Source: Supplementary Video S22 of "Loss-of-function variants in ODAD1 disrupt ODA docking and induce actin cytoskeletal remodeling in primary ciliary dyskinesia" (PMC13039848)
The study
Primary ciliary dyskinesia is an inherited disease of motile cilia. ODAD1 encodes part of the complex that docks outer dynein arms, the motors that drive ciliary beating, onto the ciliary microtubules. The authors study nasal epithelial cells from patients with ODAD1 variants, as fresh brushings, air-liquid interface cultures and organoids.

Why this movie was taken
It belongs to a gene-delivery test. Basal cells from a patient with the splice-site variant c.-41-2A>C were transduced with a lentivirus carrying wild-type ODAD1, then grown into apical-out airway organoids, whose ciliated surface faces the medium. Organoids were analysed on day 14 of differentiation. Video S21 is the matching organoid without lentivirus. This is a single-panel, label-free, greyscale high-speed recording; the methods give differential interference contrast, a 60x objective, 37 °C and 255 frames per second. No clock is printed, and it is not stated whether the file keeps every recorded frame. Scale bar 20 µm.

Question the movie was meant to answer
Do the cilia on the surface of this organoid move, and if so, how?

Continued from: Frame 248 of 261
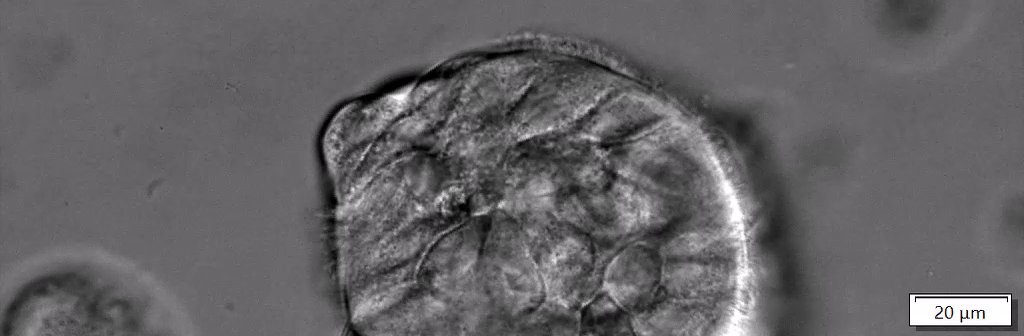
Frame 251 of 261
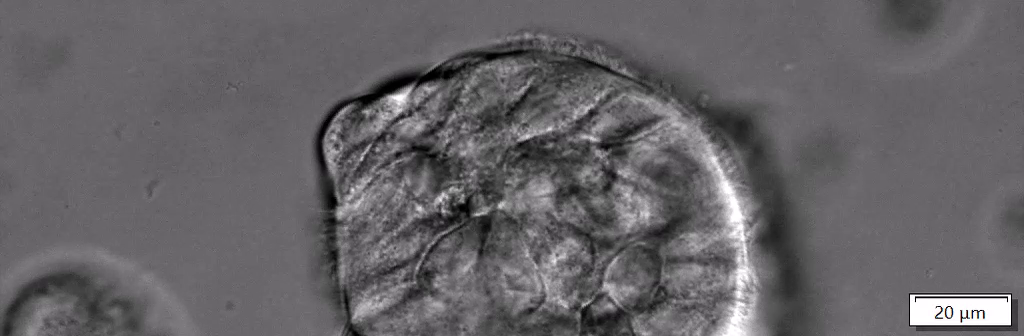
The right-flank cilia move through roughly half a beat, with separate patches changing differently. High on the flank, spotted shafts become coarser, then stand out as outward streaks, while the thin arched rim of the tips barely moves. Below the slanted tuft, hazy, poorly separated shafts arch outward, draw in to a closed fringe and then lean as a slanted bundle. At five- and six-frame periods, three frames should give just such partial changes. The patches are at different phases, and with unequal periods their phase difference must keep drifting, although shafts crossing the focal plane also alter what is seen.

The slanted tuft keeps its angle, still fitting small bends or motion along the line of sight. The uppermost left-flank projection sways through most of a cycle, those below it only fade and sharpen, and the apical border stays fixed. The particles near the right shoulder move less than half a micrometre.

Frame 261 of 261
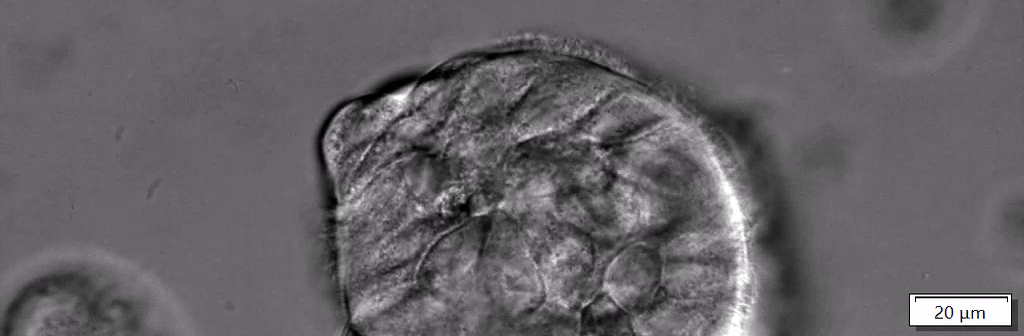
The right-flank cilia keep beating to the end of the recording over a fixed apical border. High on the flank, dark outward streaks soften and return as a coarser, mottled fringe about every five frames, so two beats fit here; below the slanted tuft, the curved fringe loses definition and regains its outline within five or six. At the right shoulder, tips flare outward, and the particle beside them moves about 3 µm along the surface toward the top, so transport continues.

The slanted tuft keeps its angle, and the uppermost left-flank projection still sways while those below do not. Overall, the movie shows sustained, rhythmic beating in several patches, each with its own period, beside others that hardly move, and flow directed over the top toward the bare shoulder. Whether delivered ODAD1 caused this depends on comparison with the untransduced organoid; outer-arm restoration cannot be seen here.

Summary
This apical-out organoid is a compact airway epithelium whose multiciliated cells point their cilia into the medium. Dynein motors normally bend such cilia, and ODAD1 helps anchor the outer-arm dyneins. Cilia beat from the first frames to the last. Postures recur about every three frames over the right half of the top, five high on the right flank and six lower down; the uppermost left-flank projection sways about every four, and two prongs among the central cells open and close every five. One slanted tuft and the lower left-flank projections show no clear swing. At 255 frames per second these repeats would mean about 43–85 Hz, far above the roughly 9 Hz of healthy nasal spheroids (PMC5364668), so the file almost certainly omits recorded frames. The study's control AVI holds 2000 frames; if this recording was equally long, one frame here is about 30 ms and the beats are roughly 6–10 Hz. That is an inference. Particles drifted over the right shoulder and top toward the bare shoulder, then outward. The organoid rocked slightly and recoiled twice (frames 67–77 and 206–209).

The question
Yes, cilia move on this organoid, rhythmically and in several separate patches. The low right flank shows wide arches (frames 72–77 and 208–215), the high right flank opens and closes (174–189), and the left projection sways (1–16). Motion is uneven: patches differ in period and phase, and some barely move. Frames 1–141 and 204–261 support directed flow. Exact frequency, full stroke shape and stroke direction remain unresolved, because frames are omitted and shafts cross the focal plane. In the matching untransduced organoid (Video S21), no patch visibly beats in the filmed plane; the whole organoid only drifts slowly. That fits rescue by ODAD1, but it is one organoid each, cilia are hard to see in S21, and outer arms are not visible, so replicates and staining are needed.

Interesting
1. Neighbouring patches keep different beat periods throughout, from three to six frames, beside a tuft that hardly moves. Cells could carry different amounts of delivered ODAD1 and hence of outer arms, or differ in maturity or viewing angle. I am confident of the difference and unsure of its cause. Measure beat frequency cell by cell from the full recording, then stain the same cells for ODAD1 and the outer-arm protein DNAH5.

2. Two particles moved along the top toward the bare shoulder and then turned outward near the end of the fringe (frames 1–154), and later ones approached over the right shoulder. Cilia with unequal rhythms may still share enough stroke direction to pump fluid, which leaves the surface where cilia end. Confidence is moderate for ciliary flow and low for the pattern. Track many beads in transduced and untransduced organoids, and stain basal feet to measure ciliary alignment.

3. The organoid did not rotate steadily, but twice turned by roughly 0.1–0.2° about a point near its lower right flank and sprang back, while a neighbouring organoid stayed still. It is probably tethered or resting on something elastic, so its ciliary thrust cannot turn it; healthy airway spheroids in other work either spin or beat without rotating (PMC5364668). The rock is clear; its cause is a guess. Film freed organoids for minutes and compare rotation with ciliated area and alignment.

